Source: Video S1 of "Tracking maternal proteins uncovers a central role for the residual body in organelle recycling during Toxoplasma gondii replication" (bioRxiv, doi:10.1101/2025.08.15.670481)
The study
The authors use HaloTag pulse-chase labelling to ask what happens to the mother's proteins and organelles when T. gondii tachyzoites replicate by endodyogeny, in which two daughter cells are assembled inside one mother cell. Parasites grow in human foreskin fibroblasts.

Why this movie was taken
It follows the inner membrane complex (IMC), flattened vesicles beneath the parasite plasma membrane. IMC1-Halo parasites were labelled for 1 h with Janelia Fluor 646 and washed before being added to host cells, so magenta reports IMC1 already present at labelling (maternal IMC1); IMC1 made later is not labelled. Green is Cb-Emerald, a chromobody that marks F-actin. No drug treatment is mentioned. Single panel, live imaging in a single optical plane at 37 °C (Leica DMI8, 100x objective). The methods give one image every 15–30 min for 12 h; the exact interval for this movie is not stated, and no clock or scale bar is visible in the frames supplied.

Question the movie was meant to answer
What happens to the amount and location of maternal IMC1 in individual parasites over time, and does this differ between parasites that replicate and those that do not?

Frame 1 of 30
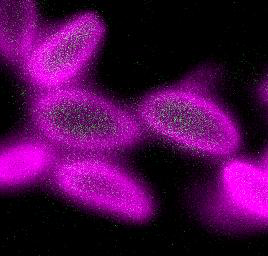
Each Toxoplasma tachyzoite is held in shape by its pellicle: the plasma membrane, the flattened sacs of the inner membrane complex (IMC), and a filament meshwork on the sacs' inner face. IMC1 is one of the alveolin proteins of that meshwork, which stiffens the cell. In endodyogeny, as known from other work, two daughters build their own IMC scaffolds inside the mother, then emerge taking over her plasma membrane while her old IMC is dismantled. Because only IMC1 made before the pulse carries the dye, the experiment can ask whether the mother's protein persists, is destroyed or is passed on, with non-dividing parasites as the comparison.

At the start, maternal IMC1 still lies at the parasite periphery: several elongated cells show a labelled rim around a dimmer interior, as expected for an optical section through an intact cortical shell. Signal differs between neighbours. The two brightest cells, at the edges of the group, look filled, probably because the plane grazes their cortex or the signal is saturated, though their label content may also differ. No labelled daughter scaffolds are visible, but buds made of new IMC1 would be dark, so early division cannot be excluded. The F-actin chromobody gives faint, grainy signal with no clear filaments inside most parasites, but is very weak in the two brightest, which may express the reporter poorly or be less active.

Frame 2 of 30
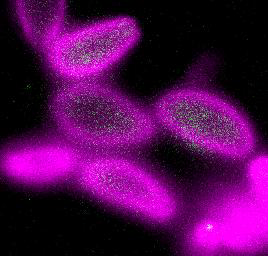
The parasites keep their maternal IMC1 in the cortex over this interval. The four cells in the middle of the group still show a labelled rim around a dimmer interior, with no clear loss of signal and no sign that a mother's shell is being dismantled. This fits IMC1 sitting in a stable meshwork, though one interval is too short to judge turnover. The whole group has shifted together, and the uppermost complete parasite has also tilted, keeping its elongated outline as a stiff pellicle would allow.

The clearest change is beside the brightest parasite, where strongly labelled material now forms a broad mass with a rounded lobe holding a small spot of chromobody signal. This could be neighbouring parasites moving into the plane, or maternal IMC1 gathered near an F-actin-rich site such as a residual body, the remnant left between daughters. Saturation hides any boundaries, so I would not call it division or IMC1 relocation yet.

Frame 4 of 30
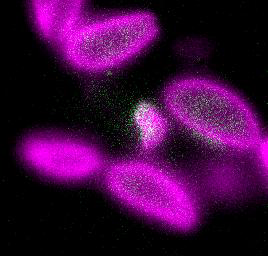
The central parasite is dismantling its maternal cortex, probably as endodyogeny ends. It had a continuous IMC1 rim, then the labelled protein drew back to the end nearest its right-hand neighbour, and it now forms a small compact body overlapping strong F-actin chromobody signal. Only faint, grainy chromobody marks where the rest of the cell lay. Those are probably daughters with shells of new, undyed IMC1, though their outlines are not visible. The body fits maternal meshwork collected at the basal pole, at the actin-rich residual body that joins daughters. Loss of focus explains this less well, since adjacent rims stay sharp. One plane cannot show how much IMC1 was degraded rather than gathered.

The neighbours keep their labelled shells, so the collapse is specific to one cell rather than general turnover. The bright mass noted earlier faded to a haze within one interval, so it was most likely parasites passing through the plane, not relocated IMC1.

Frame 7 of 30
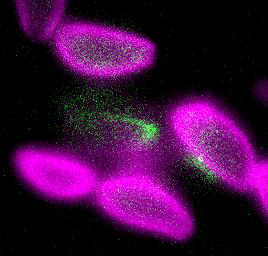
The dividing central parasite now clears the maternal IMC1 it had gathered at its base. The compact body shrank sharply within one interval and was no longer distinct after two, while neighbouring parasites kept bright shells, so bleaching is an unlikely cause. The F-actin focus stayed in view at the same site, which argues against simple focus drift. Degradation is the likeliest fate, perhaps by the proteasome, though dispersal or movement out of plane is possible. The dim IMC1 haze nearby could be out-of-focus neighbours or dispersed protein.

F-actin outlasts the label: the chromobody focus sends a strand back through the grainy area where the daughters probably lie, as expected of actin linking daughters to a residual body. No labelled rims appear there, so this plane gives no sign that daughters reuse much maternal IMC1.

The right-hand neighbour retains its shell while F-actin strengthens just outside one flank, probably in the vacuole's actin network. Its thickened IMC1 end may be a tilted cortex rather than early collapse.

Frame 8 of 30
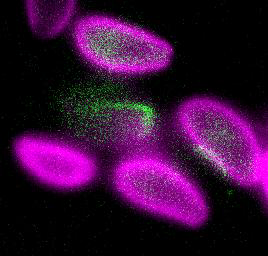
The divided central parasite is now reorganising its F-actin, with no recovery of maternal IMC1. The compact chromobody focus at the base has spread into a hooked band, continuous with the strand running back through the grainy daughter area. Actin may be redistributing along the face between the daughters as they settle side by side, still joined at the residual body, although a tilt of the same structure could look similar. The area still has no labelled rim. The low IMC1 haze persists on the side toward the lower neighbours, so it is either dispersed protein or out-of-focus label, and clearance cannot be called complete.

The right-hand neighbour's thickened end has resolved into an even, thinner rim around a clear interior, which supports a tilted cortex over early collapse. The F-actin on its flank now forms a longer line hugging the cortex, probably vacuolar actin lying against the parasite. The other neighbours keep closed IMC1 shells, so maternal IMC1 remains stable in parasites that have not divided.

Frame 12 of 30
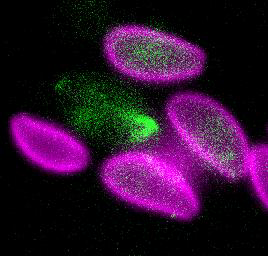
The divided central parasite has re-gathered its F-actin at the base, and its progeny now stand out as cell bodies without maternal IMC1. The hooked chromobody band drew back to a compact focus within one interval, then enlarged into a bright cap by the latest frame. This probably marks actin regrowing at the residual body that joins the daughters, though a tilt could enlarge it. Grainy chromobody fills the elongated region ahead of it, with a weaker spot at the far tip, but the border between daughters is unresolved.

The IMC1 haze no longer follows this region and lies between the lower and right-hand neighbours. It is therefore more likely an out-of-focus labelled parasite than dispersed protein, which strengthens the case for near-complete clearance.

Neighbours remaining in view keep closed IMC1 shells. The right-hand one lost its flank F-actin line, so that was a transient assembly. The partly visible uppermost parasite lost its rim from view, leaving faint chromobody nearby: it divided or simply moved away.

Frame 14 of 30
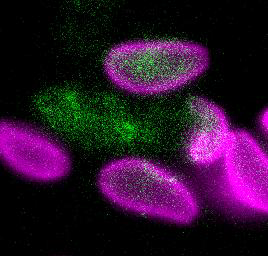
The right-hand neighbour now appears to be shedding its maternal cortex, probably making it the second parasite with a resolved shell in this field to finish endodyogeny. Its closed IMC1 shell first lost its rim on the end and flank facing the central progeny, while label thickened toward the opposite end. One interval later, maternal IMC1 was concentrated in a rounded lobe, with a remnant along the far flank, and faint chromobody signal without IMC1 lay beside the open side, where daughters are probably emerging. This repeats the polarised retraction seen in the central parasite. Tilt remains possible, but unlike the earlier thickened end, this one comes with an opened shell. The lobe also carries chromobody signal, consistent with actin at the basal pole.

The central progeny still show no labelled rims. Their actin cap shrank to a weaker focus, so that build-up was transient. The lower neighbour carries a thin F-actin line along the flank facing the dividing cell, much like the one the right-hand neighbour had earlier, though what it does is unknown. Other neighbours kept closed, somewhat dimmer shells over the same interval, so abrupt opening follows each parasite's own division rather than a shared clock.

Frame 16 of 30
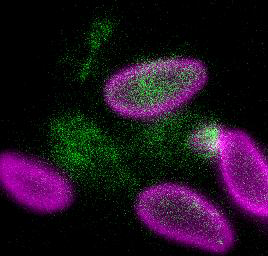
The second dividing parasite is now clearing the maternal IMC1 it had gathered at its base. Its bright lobe and flank remnant shrank within one interval to a smaller, diffuse cap, then to a small body with much less label, while F-actin condensed there into a bright chromobody focus. The central parasite showed the same pairing of shrinking IMC1 and persistent actin, which supports division over tilt. Actin probably marks the new residual body, and local degradation of the old meshwork is the likeliest fate, though escape from the plane remains possible. The grainy chromobody area ahead, probably the daughters, shows no labelled rim.

The other shells stay closed. The very bright parasite behind the dividing one again shows a rim and dimmer interior, so its swollen brightness one note ago came largely from focus or saturation, and the nearby haze has gone, as expected of out-of-focus label. The central progeny have lost their distinct basal actin focus. A chromobody strand without IMC1 appeared near the site of the partly visible uppermost parasite, perhaps actin linking its progeny.

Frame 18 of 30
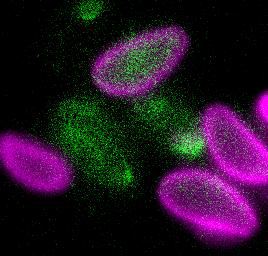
The second divided parasite has lost most of the maternal IMC1 gathered at its base, but clearance now slows almost to a halt. The label fell again within one interval, then held as a weak remnant, while the F-actin focus broadened into a patch that separated from the neighbouring shell. That separation makes the patch more clearly this family's own structure, probably its residual body. The chromobody-filled region ahead still has no labelled rim, so there is no sign that its daughters reuse much old IMC1.

The central progeny again show a small F-actin focus at the end toward the lower neighbour. Its earlier loss was therefore either focus drift or actin turnover, not permanent disassembly. At the site of the former uppermost partial parasite, the F-actin strand has given way to a compact, rounded patch, so actin there is also being reshaped.

The undivided parasites keep closed IMC1 shells. The lower one has a brighter outer flank with haze beyond it, which could be a tilted cortex, another parasite beneath or early retraction; its unbroken rim argues against calling division yet.

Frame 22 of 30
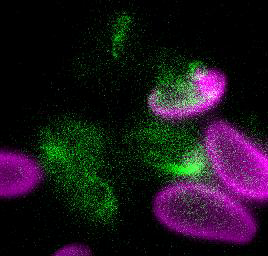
The uppermost complete parasite has become the third to open its maternal cortex in view, probably as its daughters emerge. Its IMC1 shell stayed closed until the last interval, dimming only gradually like its neighbours', although chromobody signal inside had already become uneven. Then the rim disappeared from one flank, leaving label along the opposite flank and in a dense lobe at one end, with IMC1-free chromobody signal bulging through the opening. In-plane IMC1 hardly changed at this step, so the label was redistributed before it was lost. The abrupt, one-sided retraction matches the earlier cases, suggesting a long-lived meshwork gathered toward the basal pole only late in division.

Above it, where the partly visible parasite had been, F-actin opens into a hollow ring about a quarter of a parasite long, which persists for three frames and is then replaced by a strand. The ring may be actin around a residual body, and the strand actin between progeny, though rotation could contribute.

In the second family, the weak IMC1 remnant persists beside the actin focus with no clear further decline. F-actin there repeatedly extends as a strand and shortens, suggesting active remodelling. Neither older family regains a labelled rim. The lower neighbour keeps an even, closed shell, so its earlier bright flank was not early retraction.

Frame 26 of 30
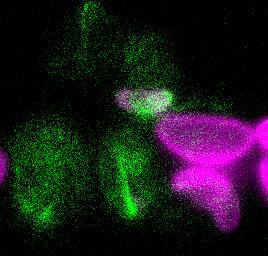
The lower neighbour has now probably become the fourth parasite to open its maternal cortex in view. Its closed IMC1 shell gave way within one interval to a dense, curved mass against the undivided parasite beyond it, which then became an irregular wedge, leaving only faint chromobody signal where the cell body had been. The brightening fits meshwork gathered into less space. No daughters are resolved, though, so a tilted or newly arrived parasite remains possible.

The third parasite completes its retraction: maternal IMC1 shortened from a cup to a small basal body as F-actin chromobody built up over it. About two-thirds of the in-plane label disappeared over these four frames, while IMC1-free progeny extended from the opposite side. Opening was abrupt and the loss followed over several frames, overlapping with further compaction, so retraction and probable degradation may be linked but separable steps.

In the second family, F-actin lengthens into a strand between the probable daughters, and the lingering IMC1 remnant finally drops to a trace. The undivided parasite rotates but stays closed and labelled. Closed shells have dimmed slowly throughout, so some bleaching, turnover or focus loss is present, but it is too slow and too uniform to explain these abrupt local losses.

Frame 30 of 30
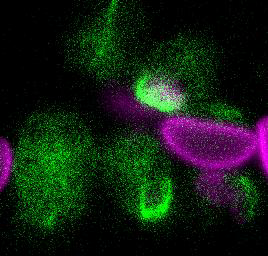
The fourth parasite is clearing its maternal IMC1, which makes division more likely than a passing or tilted cell. Its irregular wedge thins at each interval to a faint patch against the undivided neighbour, while an F-actin band builds along its outer side. The neighbour's rim also dims at first, so some of the initial fall is probably focus, but that shell then holds steady as the wedge keeps fading. Degradation is the likeliest cause; no daughters are resolved.

In the third family, by contrast, the basal IMC1 body stops fading and stays at about the same level over these four frames, so clearance has paused, as it did in the second family. F-actin there forms a cup around the side of the remaining IMC1 facing away from the progeny, probably the residual body's actin cortex. The second family's strand shortens, then opens into a similar cup around a dim core with at most a trace of IMC1. The new IMC1 haze nearby is probably an out-of-focus parasite.

Undivided parasites still have closed, labelled shells, though dimmer than at the start, and no progeny show labelled rims. Maternal IMC1 therefore stays in the cortex until division, then is gathered and largely removed, with little visible inheritance in this plane.

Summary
Toxoplasma tachyzoites keep their shape with a cortical IMC1 meshwork, and endodyogeny builds two new cortices inside the old one. No clock is shown; at 15–30 min per image, 30 frames would span roughly 7–14.5 h, against a stated 12 h of imaging. Maternal IMC1 began as closed peripheral shells (frames 1–2). Four parasites then dismantled theirs separately: the central one by frame 4, the right-hand neighbour around 13–14, the uppermost complete parasite at 22 and, less certainly, the lower neighbour at 25–26. A fifth, partly visible at the top, lost its rim from view at frame 10 and was followed by IMC1-free chromobody structures, so it may also have divided. In the clearest cases the shell opened on one side and label retracted to one end, probably the basal pole, where F-actin chromobody concentrated. The gathered IMC1 then faded: indistinct by frames 6–7 in the first family; mostly lost by 17 in the second, leaving a remnant until about 24; down by two-thirds from 22 to 26 in the third, then level to 30; still falling at 30 in the fourth. IMC1-free chromobody regions beside these sites are probably daughters. Local degradation is the likeliest fate, but it was not shown directly. Other parasites kept closed shells, which dimmed slowly.

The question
The movie answers this partly, with a clear contrast. In parasites that did not visibly divide, maternal IMC1 stayed cortical. Its rim brightness was not constant: shells still closed lost roughly 40% over about 20 frames, much the same in cells that later divided and one that did not, so bleaching, slow turnover or focus contributes. In dividing parasites IMC1 was gathered at one end and mostly lost within about 2–6 frames (frames 3–7, 13–17, 22–26), far faster. No probable progeny show a labelled rim, so substantial inheritance is not seen. In the paper's companion movies, maternal RON2 and MIC2 remain visible within daughters, so this labelling can reveal inheritance. The maternal IMC membrane protein GAP40 is recycled into daughters (PMC4134349), so IMC1 may be treated differently from the membranes it lines. Individual daughters are not resolved, and division is inferred. One optical plane, drift and saturation prevent measuring total IMC1, separating degradation from escape out of plane, or excluding low-level inheritance.

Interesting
1. Clearance may have a fast and a slow phase. The first family's gathered IMC1 vanished within about three frames, but the second's remnant lingered for about seven frames, and the third's body stopped fading for its last four. A resistant or enclosed pool could explain this. Moderately confident; focus and nearby shells contribute. Test with z-stacks, faster imaging and proteasome inhibitors.

2. F-actin switches between closed and linear forms. At the top site a strand (16–17) becomes a rounded patch, a hollow ring (19–21), then a strand again; the second family's strand becomes a cup by 28–30, and the third's remaining IMC1 also gains a cup. Actin may enclose the residual body or link daughters, and FRM3 makes residual-body F-actin (PMC6372287). The shapes are clear, their function a guess, and rotation could contribute. Test with actin depolymerisation or loss of FRM3, plus correlative electron microscopy.

3. Chromobody signal and division go together loosely. The left-hand parasite, which never opened, had almost no chromobody signal while visible; the undivided one at right had little. Signal in the uppermost complete parasite roughly doubled by frames 9–12, well before it opened at 22, and the lower neighbour's also rose from a low start. Undivided cells may be less active, or simply weak expressers, which limits them as controls. Low confidence from so few cells. Test by scoring viability, chromobody level and division across many vacuoles.

